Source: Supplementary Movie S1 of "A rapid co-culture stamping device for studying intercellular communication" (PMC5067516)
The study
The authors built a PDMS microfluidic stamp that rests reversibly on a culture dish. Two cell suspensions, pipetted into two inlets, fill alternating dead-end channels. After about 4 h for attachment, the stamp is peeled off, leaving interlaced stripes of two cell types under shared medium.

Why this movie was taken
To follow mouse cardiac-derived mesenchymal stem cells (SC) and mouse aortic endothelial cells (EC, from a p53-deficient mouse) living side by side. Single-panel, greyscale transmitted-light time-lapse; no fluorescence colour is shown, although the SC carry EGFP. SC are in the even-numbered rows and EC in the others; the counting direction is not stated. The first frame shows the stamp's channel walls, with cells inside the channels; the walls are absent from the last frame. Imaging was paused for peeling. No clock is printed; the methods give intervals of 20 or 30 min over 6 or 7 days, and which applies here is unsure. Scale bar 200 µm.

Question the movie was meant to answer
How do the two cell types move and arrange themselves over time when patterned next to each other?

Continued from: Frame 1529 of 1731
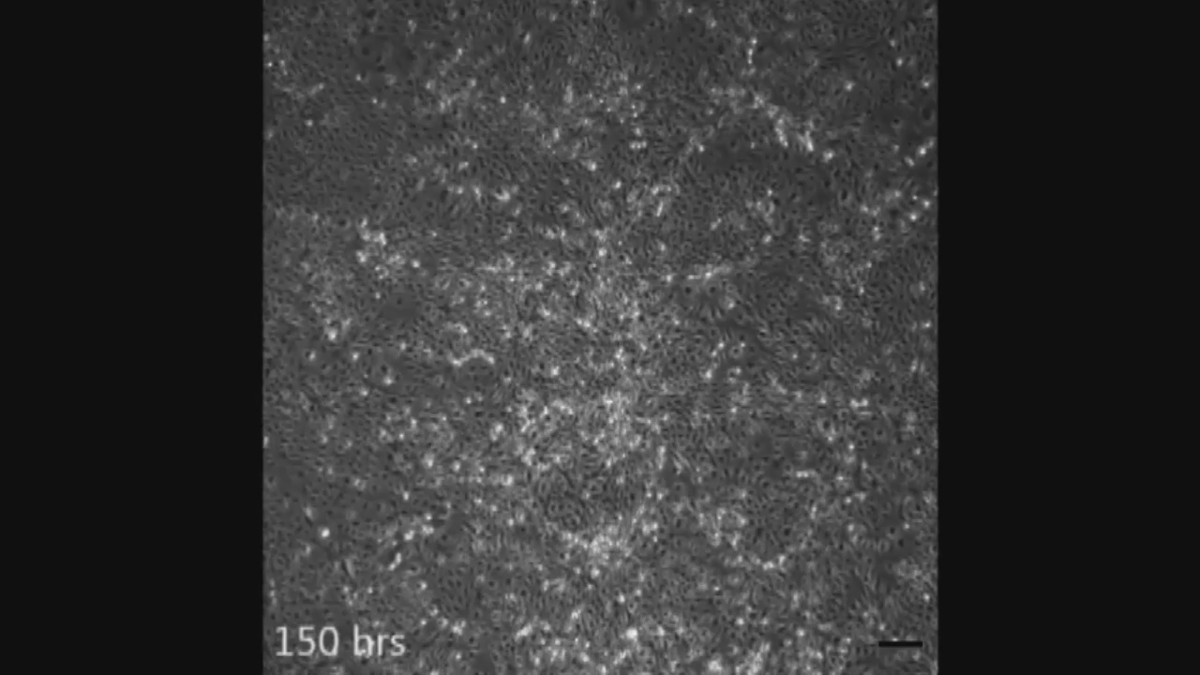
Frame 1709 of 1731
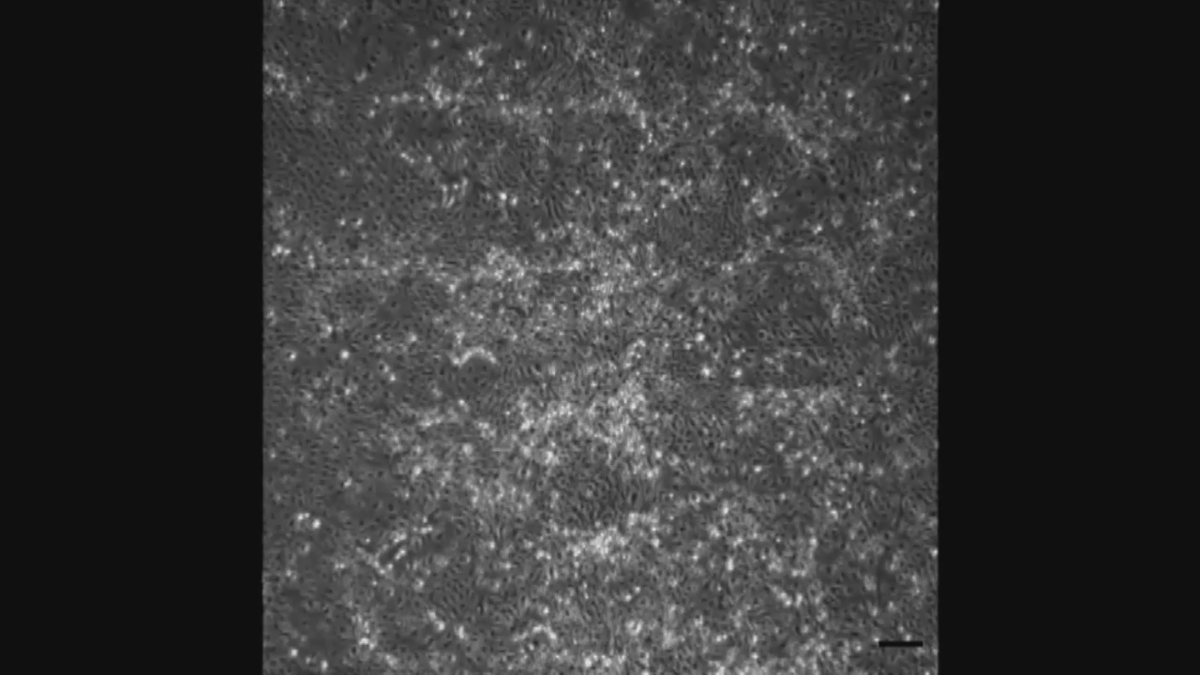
The confluent culture is still redistributing its crowding, with no sign of settling into an even monolayer by about 169 h, extrapolating from the clock, which is last printed at 165 h. The central cobblestone island keeps its place and its rim of bright, crowded cells, while the diffuse texture just above it condenses again into a thick patch from about 165 h. Such a lasting rim suggests a cohesive domain hemmed in by compressed or stacked neighbours, probably sustained by division that p53-deficient EC fail to restrain.

Elsewhere, the beaded upper-right row and the compact left cluster disperse. From about 159 h, faint broken rows of crowded cells emerge parallel to the original stripes and within about 100 µm of former SC rows. They could be surviving SC or weak renewed compression where EC domains meet, but a very straight edge on the right cuts abruptly across cells and is probably an image-joining seam, so the alignment is weak evidence. Round cells still turn over, leaving division, extrusion and death unseparated, and SC–EC mixing unresolved.

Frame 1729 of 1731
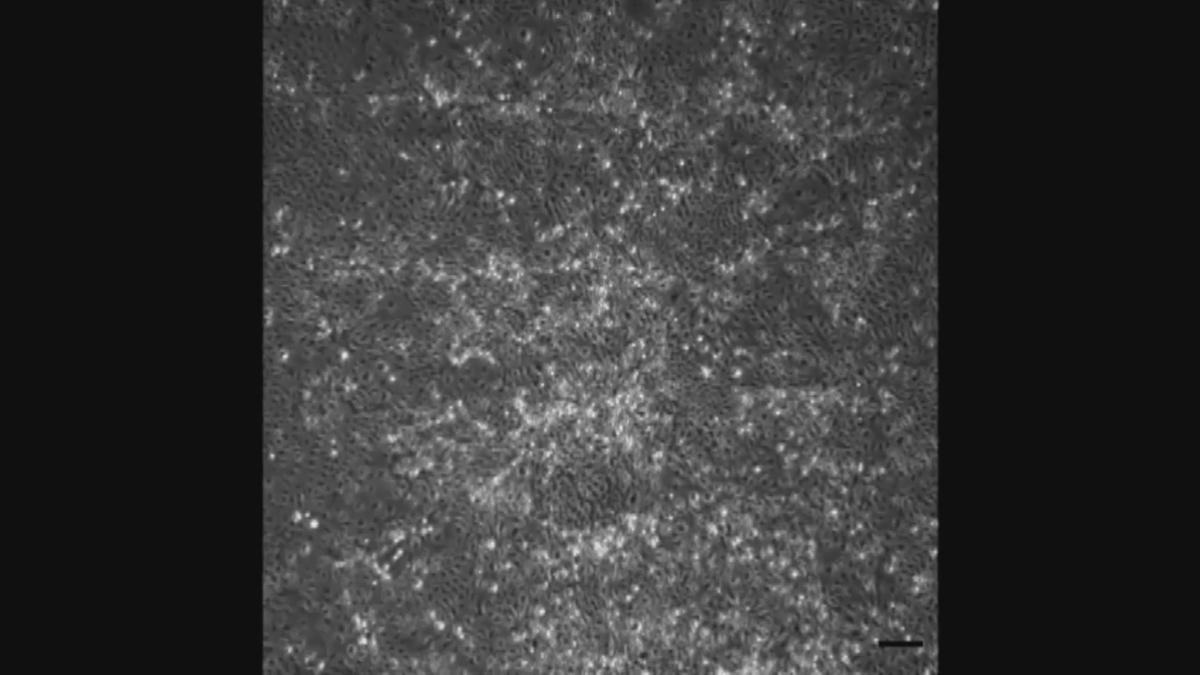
The confluent layer is holding its crowded pattern, apart from small local rearrangements. The cobblestone island stays in place with its bright rim, and crowded cells on its left draw into an oblique streak toward the upper rim, probably as neighbouring domains press together. The filament that has lain among the EC since peeling keeps its arch, so the cells under it are barely flowing over these roughly two hours.

The faint stripe-parallel rows persist near former SC rows, but straight edges lie along some of them, so image-joining seams may exaggerate them and they are weak evidence for surviving SC.

Across the movie, the seeded stripes gave way to EC cobblestone domains and transient SC cords, then a crowded layer. Without EGFP, whether SC here mixed with EC, were overgrown or died remains unresolved.

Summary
SC and EC began in separate channels (frame 1). Peeling the stamp left the SC spread and many EC rounded, but these had mostly reattached by 12 h. By 21 h, spreading and migration, probably with some division, had joined the stripes across the bare strips. From 36 to 66 h, EC cobblestone sheets expanded and elongated SC were squeezed into cords, still present at 87 h. Most cords had broken or dispersed by about 129 h, and the margins filled. Crowded patches then shifted within the full layer until about 171 h (extrapolated; the printed clock stops at 165 h), probably driven by division that p53-deficient EC fail to restrain.

A wavy bright line among the EC is not a fold of the sheet: it is a filament, probably a fibre or debris, already lying there right after peeling and reshaped by the spreading cells.

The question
The movie answers most of this. Both populations leave their stripes and meet by 21 h (frame 233). They then arrange as cobblestone sheets separated by cords (frame 881), which are later largely lost (frame 1313). In a companion recording of this same field, the tracked EC start only in the right-fed rows, so the left-fed rows, even-numbered from the top, hold the SC. The cords repeat about every 650 µm, as one seeded population does, and lie on or near the SC rows, so they are SC compressed between EC sheets. In a companion, sparser field, EGFP marks the elongated cells between EC sheets and is still visible at 132 h. Without EGFP here, the late fate of SC (mixed, overgrown or dead) is not shown.

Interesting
1. Cords tighten, then fail. Expanding EC sheets may compress contractile, less cohesive SC until their anchorage gives way. In epithelial collisions, denser sheets displace sparser ones, and blocking myosin II weakens this (PMC9276766). I am confident of the sequence and moderately confident of the mechanism. Image EGFP-labelled SC at this seeding density, cut cords by laser to measure recoil, and inhibit myosin II with blebbistatin.

2. Crowding continues after confluence. Bright spots nearly double between 129 h and the end, and patches of them move, whereas confluent endothelium normally becomes quiescent (PMC12224917). This suggests weak contact inhibition with stacking, extrusion or death. I am confident of the crowding and unsure of its cause. Compare p53-wild-type EC, using EdU, cleaved caspase-3 and confocal sections.

3. The populations tolerate peeling differently. EC, still bead-like in the channels, mostly round up, then respread within hours, perhaps because their integrin adhesions mature more slowly than those of SC. The difference is clear, but loading or channel side could explain it. Swap inlets, vary attachment time, and measure detachment under controlled shear with paxillin staining.

